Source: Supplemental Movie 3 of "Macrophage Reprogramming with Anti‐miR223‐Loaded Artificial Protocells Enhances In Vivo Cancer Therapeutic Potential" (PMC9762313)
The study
The authors make artificial protocells, about 2 µm microcapsules bounded by a cross-linked protein-polymer membrane, and inject them into zebrafish to test them as carriers of a microRNA inhibitor (anti-miR223) to innate immune cells, with cancer therapy in mind.

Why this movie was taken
It belongs to the pilot work with dextran-containing protocells carrying no inhibitor, injected into the bloodstream. The animal is a living, anaesthetised Tg(mpeg1:mCherry) zebrafish larva, 2 days post-fertilization, imaged in the caudal artery 0.5 h after injection. Red is a macrophage (mCherry driven by mpeg1); green is FITC-labelled protocells. The single panel is an Imaris 3D surface reconstruction of a time-lapse confocal recording, so smooth surfaces and highlights are rendering; the vessel is not drawn. The printed clock (min:s) runs from 00:00 to 01:38. The view is rotated at the end; that turning is not cell movement. No scale bar is visible in the frames supplied.

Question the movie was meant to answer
How do the macrophage and the protocells behave relative to each other, where is each over time, and on what timescale does anything change?

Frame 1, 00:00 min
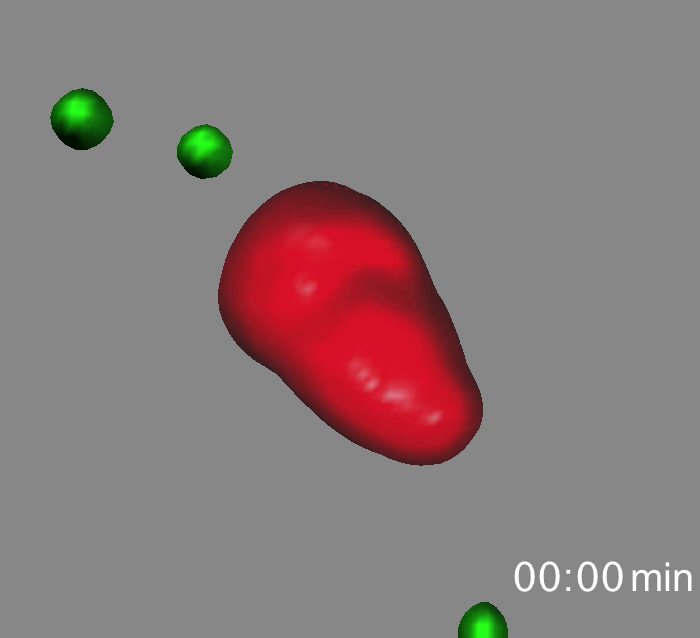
In a 2-day-old zebrafish larva, macrophages are already the working phagocytes of the blood: they sit in or against vessel walls, sample what flows past, and are known to clear injected particles within minutes to hours. When receptors (scavenger receptors, for example) bind a particle, actin pushes membrane around it, the cup seals, and the resulting phagosome matures toward a lysosome. A carrier meant to deliver anti-miR223 to innate immune cells depends on that appetite. Here the protocells hold dextran and no inhibitor, so the recording tests only whether and how fast a macrophage engages the capsule.

At the start, the mpeg1:mCherry macrophage is a compact, elongated cell, broad at one end and tapered at the other, without long protrusions, though surface reconstruction would smooth away thin filopodia or ruffles. If the capsules are about 2 µm, the cell is roughly 12 µm long. Three FITC-labelled protocells lie outside it: two off its broad end, the nearer about one capsule's width away, and a third well beyond the tapered end. None visibly touches it. The broad end could be a leading edge, but one frame cannot show polarity. No capsule is drawn inside the cell, but the reconstruction may be selective: the paper's Movie 5 appears to show this same encounter as plain fluorescence, and there the cell already carries a bright FITC cluster at its tapered end and smaller spots on its body. This is therefore probably not its first capsule.

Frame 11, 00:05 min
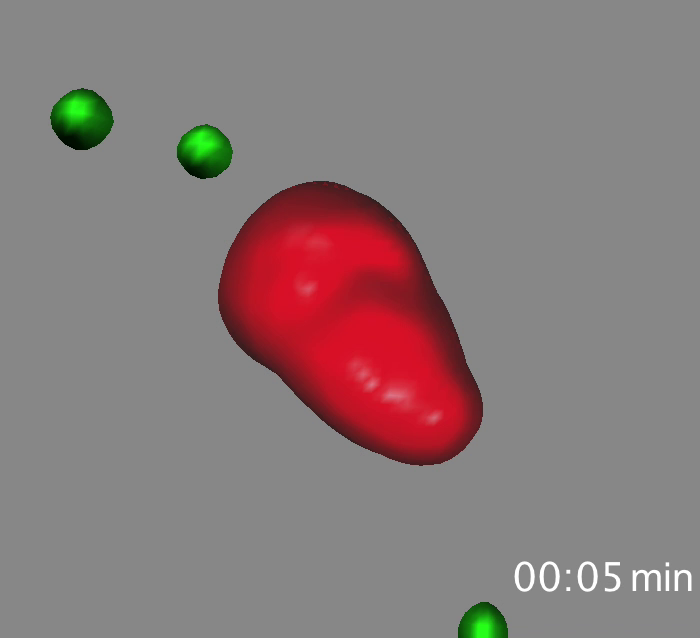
The macrophage and the three protocells show no change over these five seconds: the cell keeps its outline, the gap to the nearest capsule stays open, and no process reaches toward it. Even the fine surface relief is identical, so these frames may repeat a single acquired volume while the clock advances. The stillness therefore cannot be read as a resting cell, and macrophage protrusion is in any case slow enough to be slight over five seconds.

Nor does the stillness show that the capsules are held. Blood in the dorsal aorta, which continues as the caudal artery, averages about 390 µm/s at 2 days [PMC9598615], so a freely carried capsule would cross this field in about a tenth of a second. A scanning confocal can nevertheless catch such a capsule as a compact spot or short streak, so rounded shape alone does not separate a stuck capsule from a passing one. If a capsule is stuck to endothelium, it should reappear in the same place when the cell is next sampled, and its capture would then depend on the macrophage reaching it.

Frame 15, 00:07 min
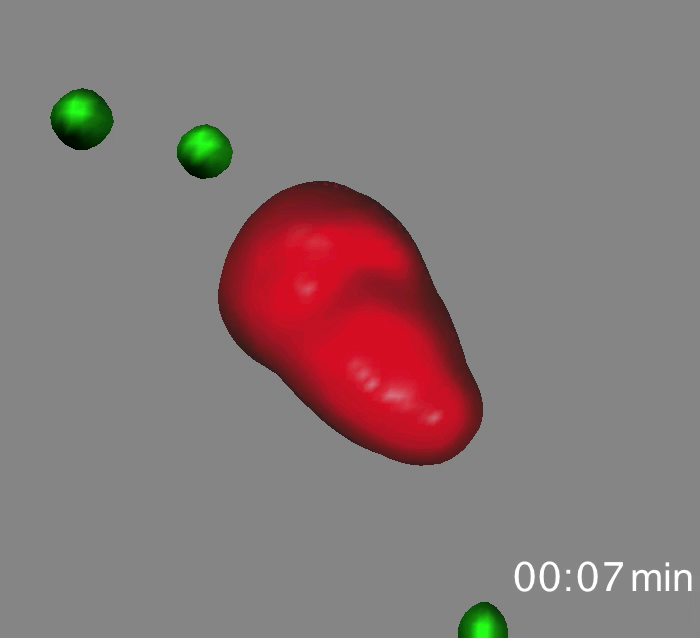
The macrophage and the three protocells are unchanged at seven seconds: the cell's outline and surface relief match the previous frame, the nearest capsule is still separated from its broad end, and no phagocytic cup or process has formed. With the relief still identical, this is probably the same acquired volume shown again, so it adds no independent evidence that the cell is quiet or that the capsules are held in place. Both readings need a frame in which the surface has been newly sampled. So far, the movie shows only that these three capsules were outside the cell and not touching it when the volume was recorded.

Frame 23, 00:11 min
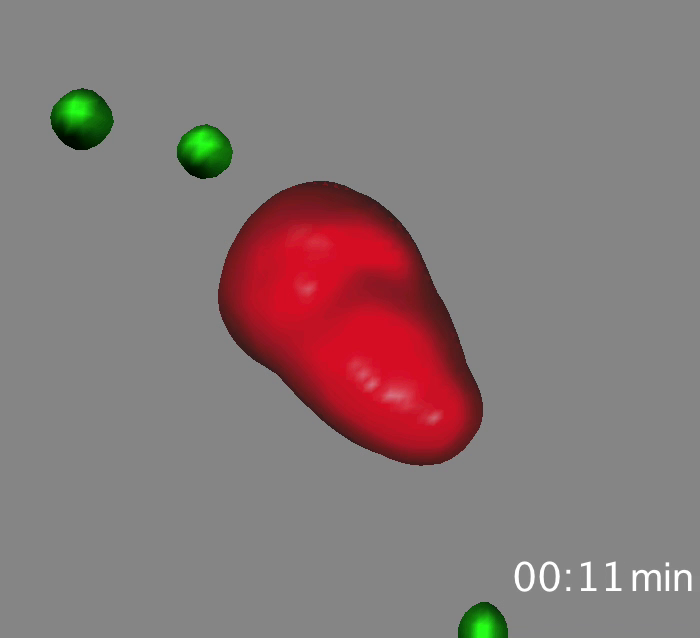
The macrophage and the three protocells show no change up to eleven seconds: the cell has the same outline and surface relief, and the nearest capsule still lies free of its broad end. No contact or cup has formed.

Because the relief is again identical, this is probably still the first volume, now held for eleven seconds. If so, the recording samples the cell no more often than about every eleven seconds, which limits what it can resolve. In cultured macrophages, engulfing a particle of a few micrometres typically takes one to several minutes from binding to closure, so successive volumes could still catch a cup partway. A capsule drifting in the blood, or a brief touch and release, could pass unseen between them. When the next volume appears, an abrupt jump in position would therefore not by itself mean fast movement.

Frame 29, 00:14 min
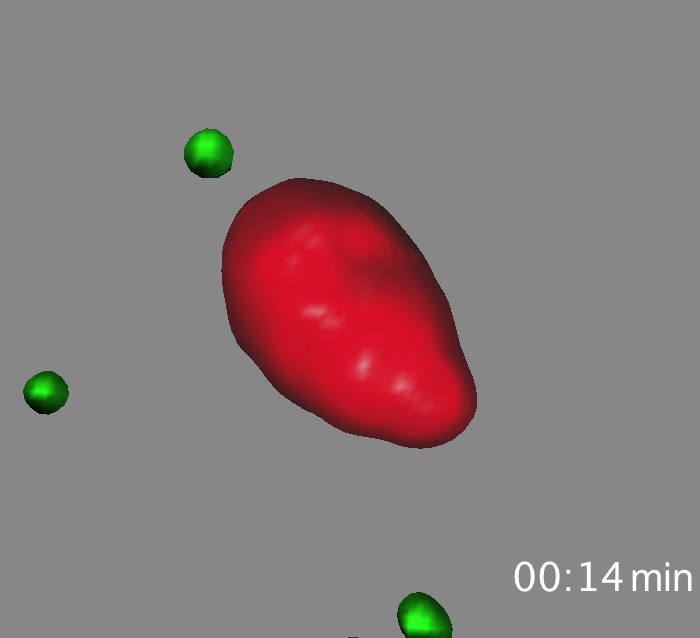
The macrophage's broad end has come closer to the nearest protocell, which itself has barely moved. In this newly sampled volume the gap between them has narrowed from about 1.9 to 1.3 µm (taking capsules as 2 µm), while that capsule lies within about 0.2 µm of its earlier place, as expected if it is held, perhaps on endothelium. The others are more mobile: its farther neighbour is gone, and one now lies off the cell's flank, about 6–7 µm away. The capsule beyond the tapered end is displaced by about 2 µm or replaced. Identities cannot be followed across the jump, so these could be drifting capsules or new arrivals in blood.

The macrophage otherwise changes shape modestly: its waist fills out, the furrow shallows and the tapered tip draws in by about 0.6 µm. Actomyosin remodelling could do this in seconds, although surface fitting may contribute. One small step is not yet a directed approach; the nearest capsule remains separate and no cup has formed, so the reshaping is not evidence of uptake.

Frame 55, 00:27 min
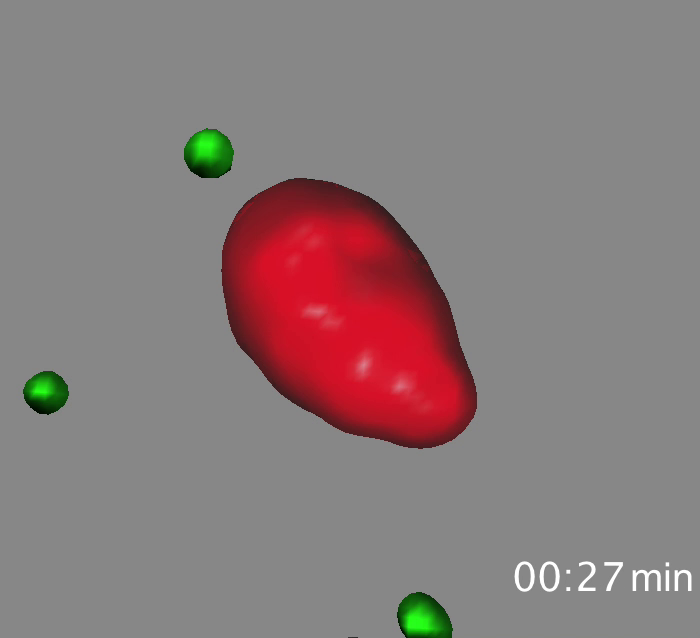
The macrophage and the three protocells show no change from 14 to 27 seconds. The cell's outline and surface relief are identical, the nearest capsule remains separate from its broad end, and the other two keep their positions exactly. This is probably the second volume held on screen, so it says nothing new about whether the flank capsule is stuck or passing, or whether the cell is still reshaping.

The hold does refine the timescale: volumes seem to be at least 13 seconds apart, slightly longer than I estimated from the first. The small advance of the broad end and the tip withdrawal seen at 14 seconds therefore had that long to develop, an ordinary pace for actomyosin-driven reshaping. At this spacing the whole recording would hold only about eight volumes, enough to catch a minute-long engulfment in a few steps but not the moment of binding. Neither volume so far shows contact.

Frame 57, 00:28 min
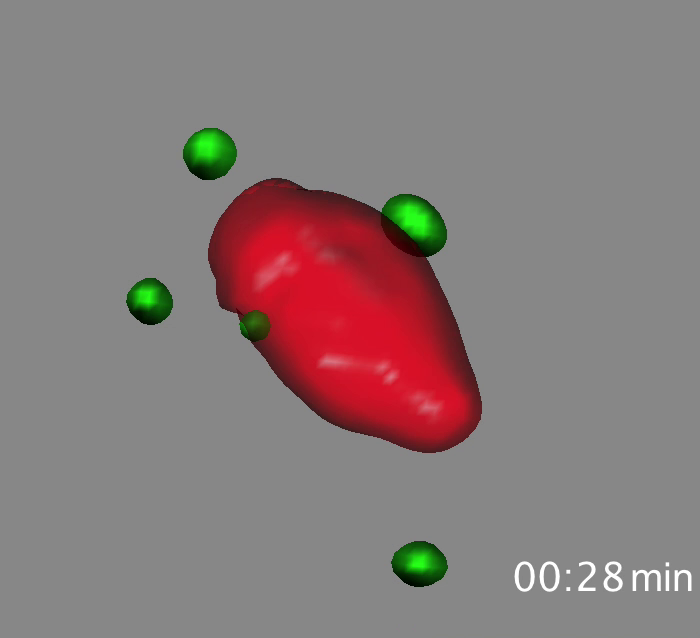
The macrophage now overlaps protocells at two sites while its broad end keeps closing on the held one. In this third volume, a small FITC-labelled body straddles its flank, mostly beneath the rendered surface, and the broad end carries a small lip just beside it. Actin-driven membrane wrapping would produce such a lip, so this may be early engulfment, though surface fitting of touching objects can also notch an outline. A larger, elongated capsule overlaps the opposite shoulder, where the outline has flattened; it could be contacting the cell, lying behind it, or passing. The small body is only about 60% of a capsule's width, so it may be a smaller capsule, a fragment or a partly detected one.

The shoulder capsule was not there at 14 seconds and was probably carried in by blood. The small body could be a new arrival, or one already on the cell that is only now bright enough to be surfaced. The capsule off the broad end has not moved, yet the gap to it has shrunk again, to about 0.9 µm, half of what it was at the start. The outlying flank capsule is about 5 µm nearer than before, if it is the same one. Because both overlapped bodies show through, the rendered cell surface is translucent.

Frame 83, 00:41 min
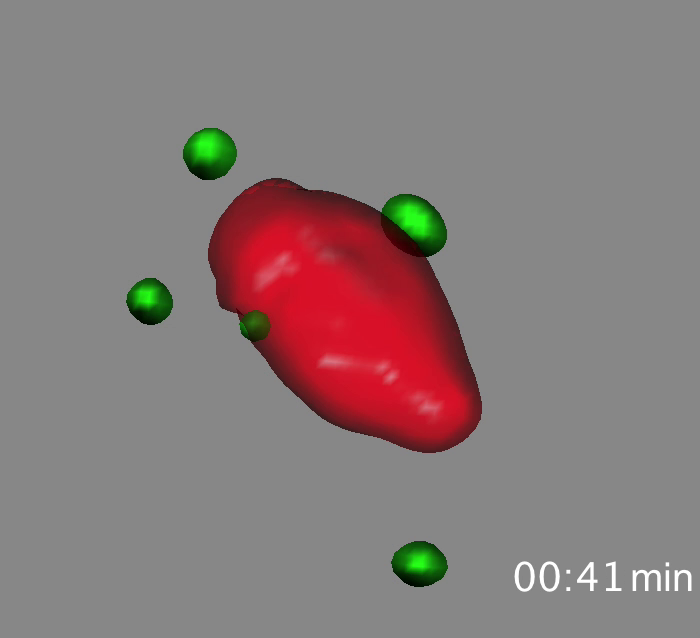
The macrophage and all five FITC-labelled bodies show no change from 28 to 41 seconds. The small body still straddles the flank beside the same lip, and the larger capsule overlaps the opposite shoulder to the same extent. The surface relief is again identical, so this is probably the third volume held on screen. It cannot show whether either capsule is bound, advancing inward or only passing.

New volumes at 14 and 28 seconds, each held for at least 13 seconds, point to a sampling interval of about 14 seconds. In the next volume, a capsule gripped by receptors and actin should stay with the cell and perhaps sit deeper, whereas one carried by blood should probably be gone.

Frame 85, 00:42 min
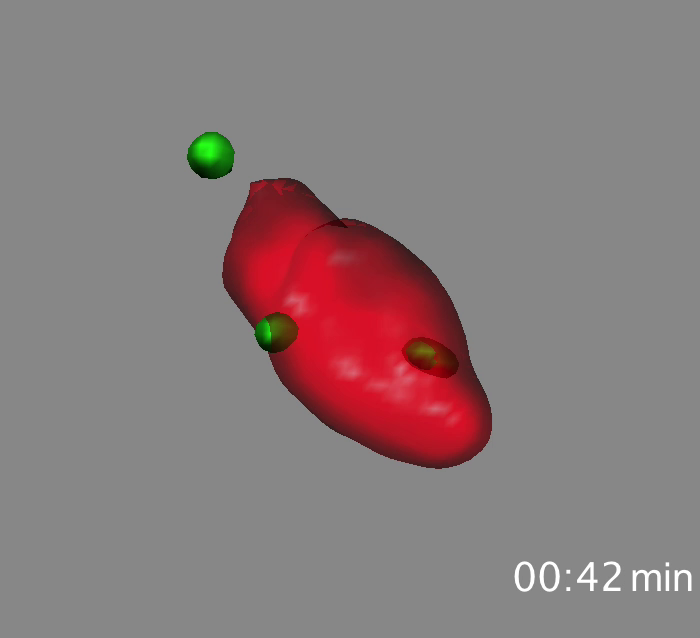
The flank protocell now looks attached to the macrophage. In this fourth volume, 14 seconds on, it sits at the junction of two lobes of the cell, still straddling the margin, and has shifted under 1 µm in the same direction as that margin. Receptor binding, with actin holding membrane against the capsule, would keep it there while free capsules change. It is no deeper, so completed uptake is not shown. Its larger size weakens the fragment idea and suggests it was partly detected before.

The shoulder capsule has gone, while a flattened body now shows through the cell near its tapered end. It could be the same capsule displaced about 5 µm, or a new one, inside or behind the cell. Two outlying capsules have vanished, probably carried away; the one off the broad end remains, untouched.

The broad end has narrowed into a blunt tip set off by a deep crease. Most of the cell has slid about 0.7 µm the other way, lengthening it by nearly 1 µm, yet the tip has kept its reach, still about 0.9 µm from the capsule. Early protrusion or stretching of that end fits this at least as well as cortical contraction, though surface fitting may exaggerate the crease.

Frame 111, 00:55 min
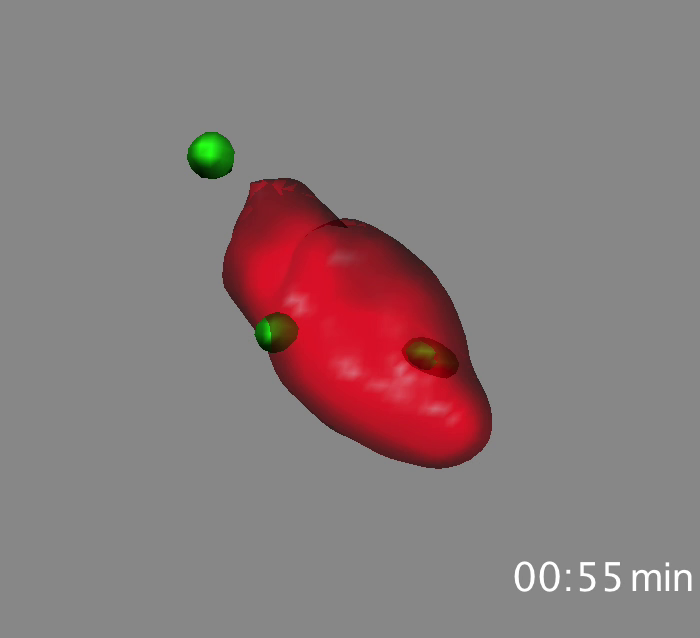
The macrophage and the three protocells show no change from 42 to 55 seconds, and the surface relief is again identical, so this is probably the fourth volume held on screen. It cannot show whether the flank capsule is being drawn in or the creased broad end is still narrowing. The fourth hold again fits sampling about every 14 seconds.

The held volume does bear on the body near the tapered end. Its two shades meet at a jagged line, as if the cell's far surface cuts through it, with one part inside the cell and the other beyond. If so, this capsule may be partly wrapped on the far side, or pressed against the cell there, rather than fully internal. Rendering order could produce the same effect, so only the rotation or a later volume can decide. A gripped capsule should persist in the next volume, whereas a passing one probably should not.

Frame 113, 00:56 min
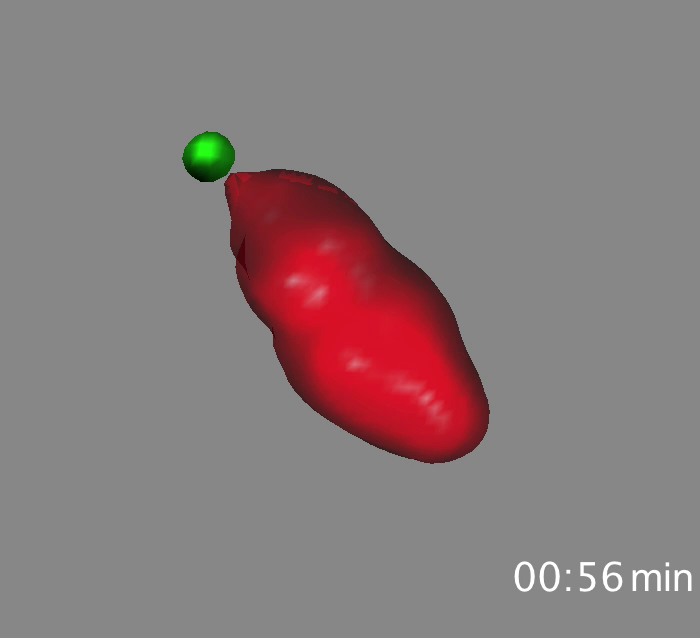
The macrophage's broad end has now reached the edge of the protocell it has been approaching. In this fifth volume the crease has gone, the two lobes have merged into one longer body, and a pointed corner of that end has advanced by roughly 0.8–1 µm, closing the projected gap from about 0.9 µm to less than 0.1 µm. The capsule has barely moved, so the cell closed the distance, continuing a narrowing seen in each new volume, at a pace that suits actin-driven protrusion. That run of steps toward one capsule suggests directed extension, though whether the cell senses the capsule is not shown. A gap this small is below the imaging resolution, and a depth gap could be hidden, so contact is likely but not proven.

The flank capsule and the body near the tapered end are no longer drawn. A shallow notch remains where the flank capsule sat. For that one, missed detection is likelier than release: in the paper's Movie 5, which appears to be the same recording, a FITC spot stays at this flank in the matching volume. The body near the tapered end was probably passing or lost to detection.

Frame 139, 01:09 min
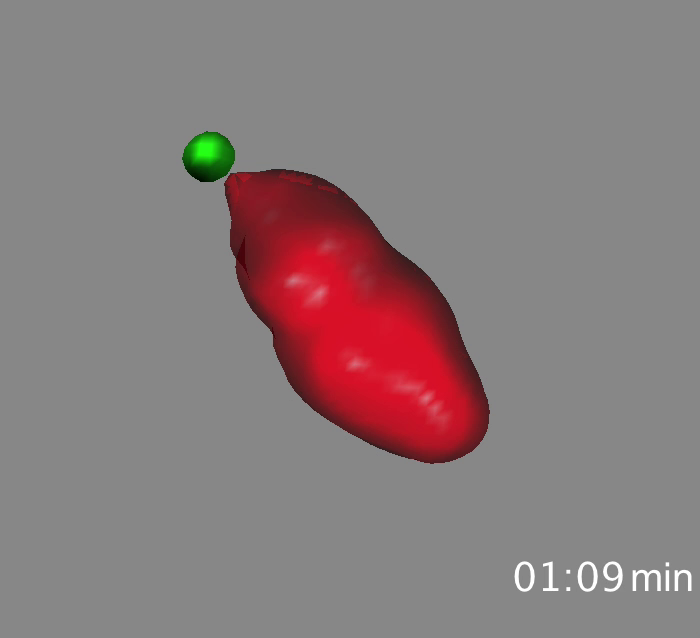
The macrophage and its one remaining rendered protocell show no change from 56 to 69 seconds. The cell's pointed corner still just meets the capsule's edge in projection, and with surface relief again identical, this is probably the fifth volume held on screen. It cannot show whether the corner is still advancing, has adhered or is about to withdraw.

The corner itself is faceted, so surface fitting may account for part of the latest step. The approach does not rest on that step alone: over five volumes the gap has gone from about 1.9 to 1.3, 0.9, 0.9 and under 0.1 µm.

The capsule is well supported as held, since it has stayed within a few tenths of a micrometre through five volumes while others came and went, perhaps by sticking to the vessel wall. If actin is driving the corner forward, the next volume should show it meeting or spreading over the capsule; if the cell merely relaxed, the gap may persist or reopen.

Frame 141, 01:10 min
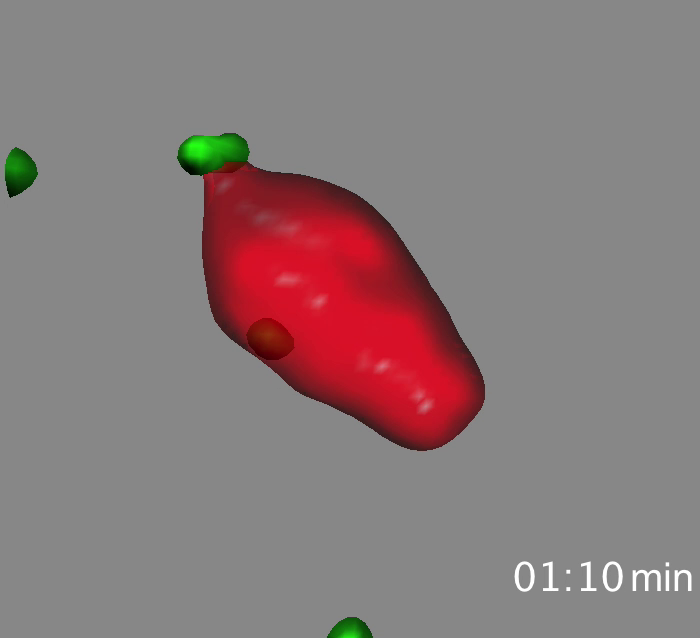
The macrophage now meets the protocell off its broad end. In this sixth volume the tip has advanced about another 0.9 µm and broadened against the capsule, and part of the FITC-labelled body shows through the cell surface. The whole cell has shifted about 0.8 µm that way without lengthening, so this step is mainly the body following its front, while the capsule stays put. The narrowed tip ending on the capsule suggests adhesion or early wrapping, but most of the body remains outside, and a depth gap could be hidden from this angle. That body is now two-lobed and wider than one capsule, yet its projected area is only about 15% greater than a single capsule's. A second capsule passing partly in front or behind, or one drawn out or moving during the scan, would both fit.

A capsule also reappears near the notch, now wholly beneath the rendered surface, while the cell margin has bulged past it. This favours a capsule that stayed on the flank and was missed by detection, perhaps now engulfed by spreading membrane; a different capsule lying behind the cell remains possible. Two others appear far from the cell, probably carried in by blood.

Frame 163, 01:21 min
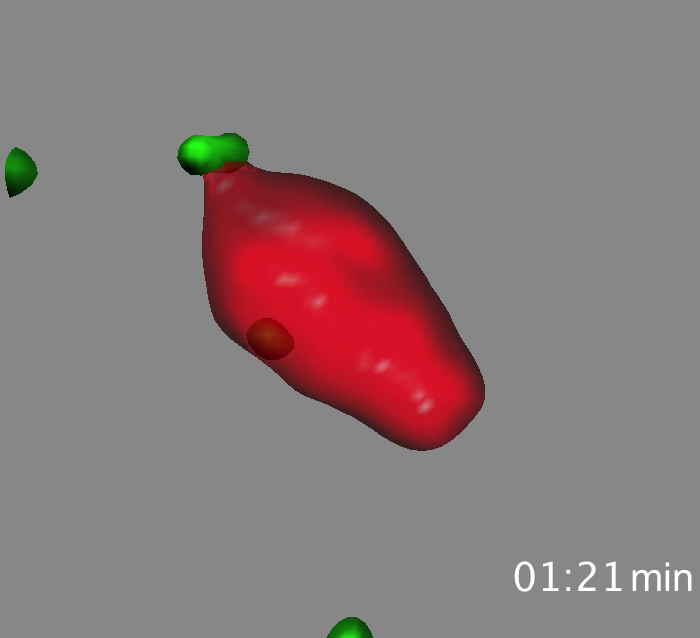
The macrophage and the four FITC-labelled bodies show no change from 70 to 81 seconds. The cell's surface relief is identical, so this is probably the sixth volume held on screen. It cannot show whether membrane is spreading over the two-lobed body at the tip or the capsule at the flank is moving inward.

On the 14-second spacing, a new volume is due at about 84 seconds. Bound capsules should persist there, with more membrane around the tip body if engulfment is advancing. A second capsule that was only passing the tip should be gone, leaving a single body.

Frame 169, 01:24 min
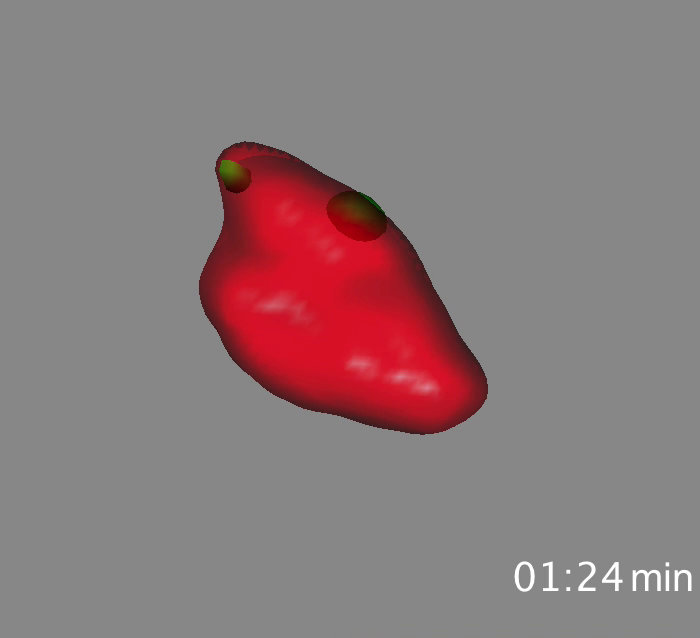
The macrophage may now be engulfing the protocell at its tip. In this seventh volume the tip has rounded into a lobe whose free side reaches about 0.8 µm farther, over part of the place where the capsule stood, and one FITC-labelled body now lies within the lobe's outline. Its centre is about 1.3 µm nearer the cell body, but it is also only about two-thirds as wide as the free capsule, so part of that displacement may come from incomplete detection, and it may not be the same capsule. Actin-driven membrane spreading over a bound capsule would produce this picture. From near-contact at 56 seconds to this takes about 28 seconds, quick for phagocytosis, so the capsule could still be cupped or lying behind the lobe. The second lobe of the tip body is gone, as expected if it was a passing capsule or a scanning effect.

The flank capsule is no longer drawn although the cell margin there has swelled outward; given its earlier return, missed detection is again likelier than loss. A large capsule now overlaps the opposite shoulder, with a sliver outside the outline. In the paper's Movie 5, apparently the same recording, the matching object is a short streak, so it was probably moving past in the blood and not bound. The two distant capsules are gone, probably also with the blood.

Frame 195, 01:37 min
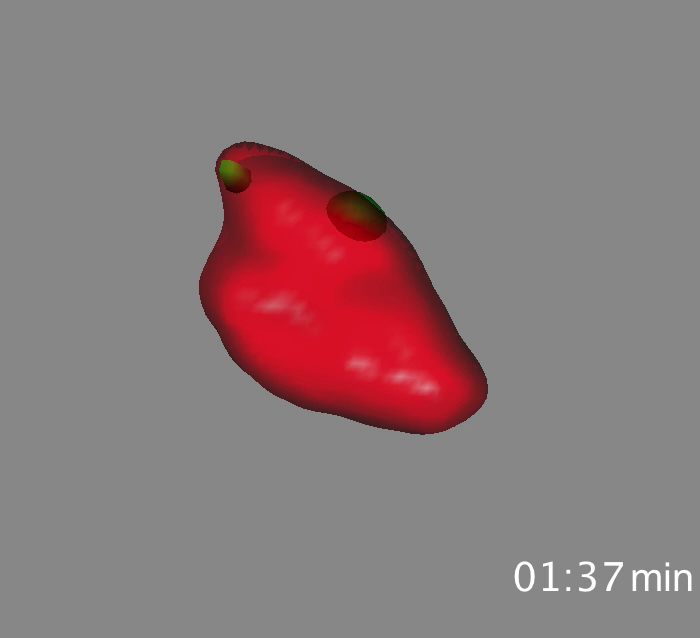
The macrophage and the two FITC-labelled protocells show no change from 84 to 97 seconds. The cell's surface relief is identical, so this is probably the seventh volume held on screen, and it cannot show whether membrane is closing over either capsule.

The held volume does limit the engulfment reading. The tip body is brighter at the cell margin and darker toward the cell body, as would happen if the rendered membrane covers it unevenly. That could be a partly closed cup, but a capsule lying against the far side of the lobe could look similar. The tip body is also only about 60% as wide as the shoulder capsule, so its identity with the capsule the tip reached is not assured.

With the clock almost at its end, turning the view should test depth: an internalised capsule should stay within the cell from every angle, whereas one merely behind it should separate.

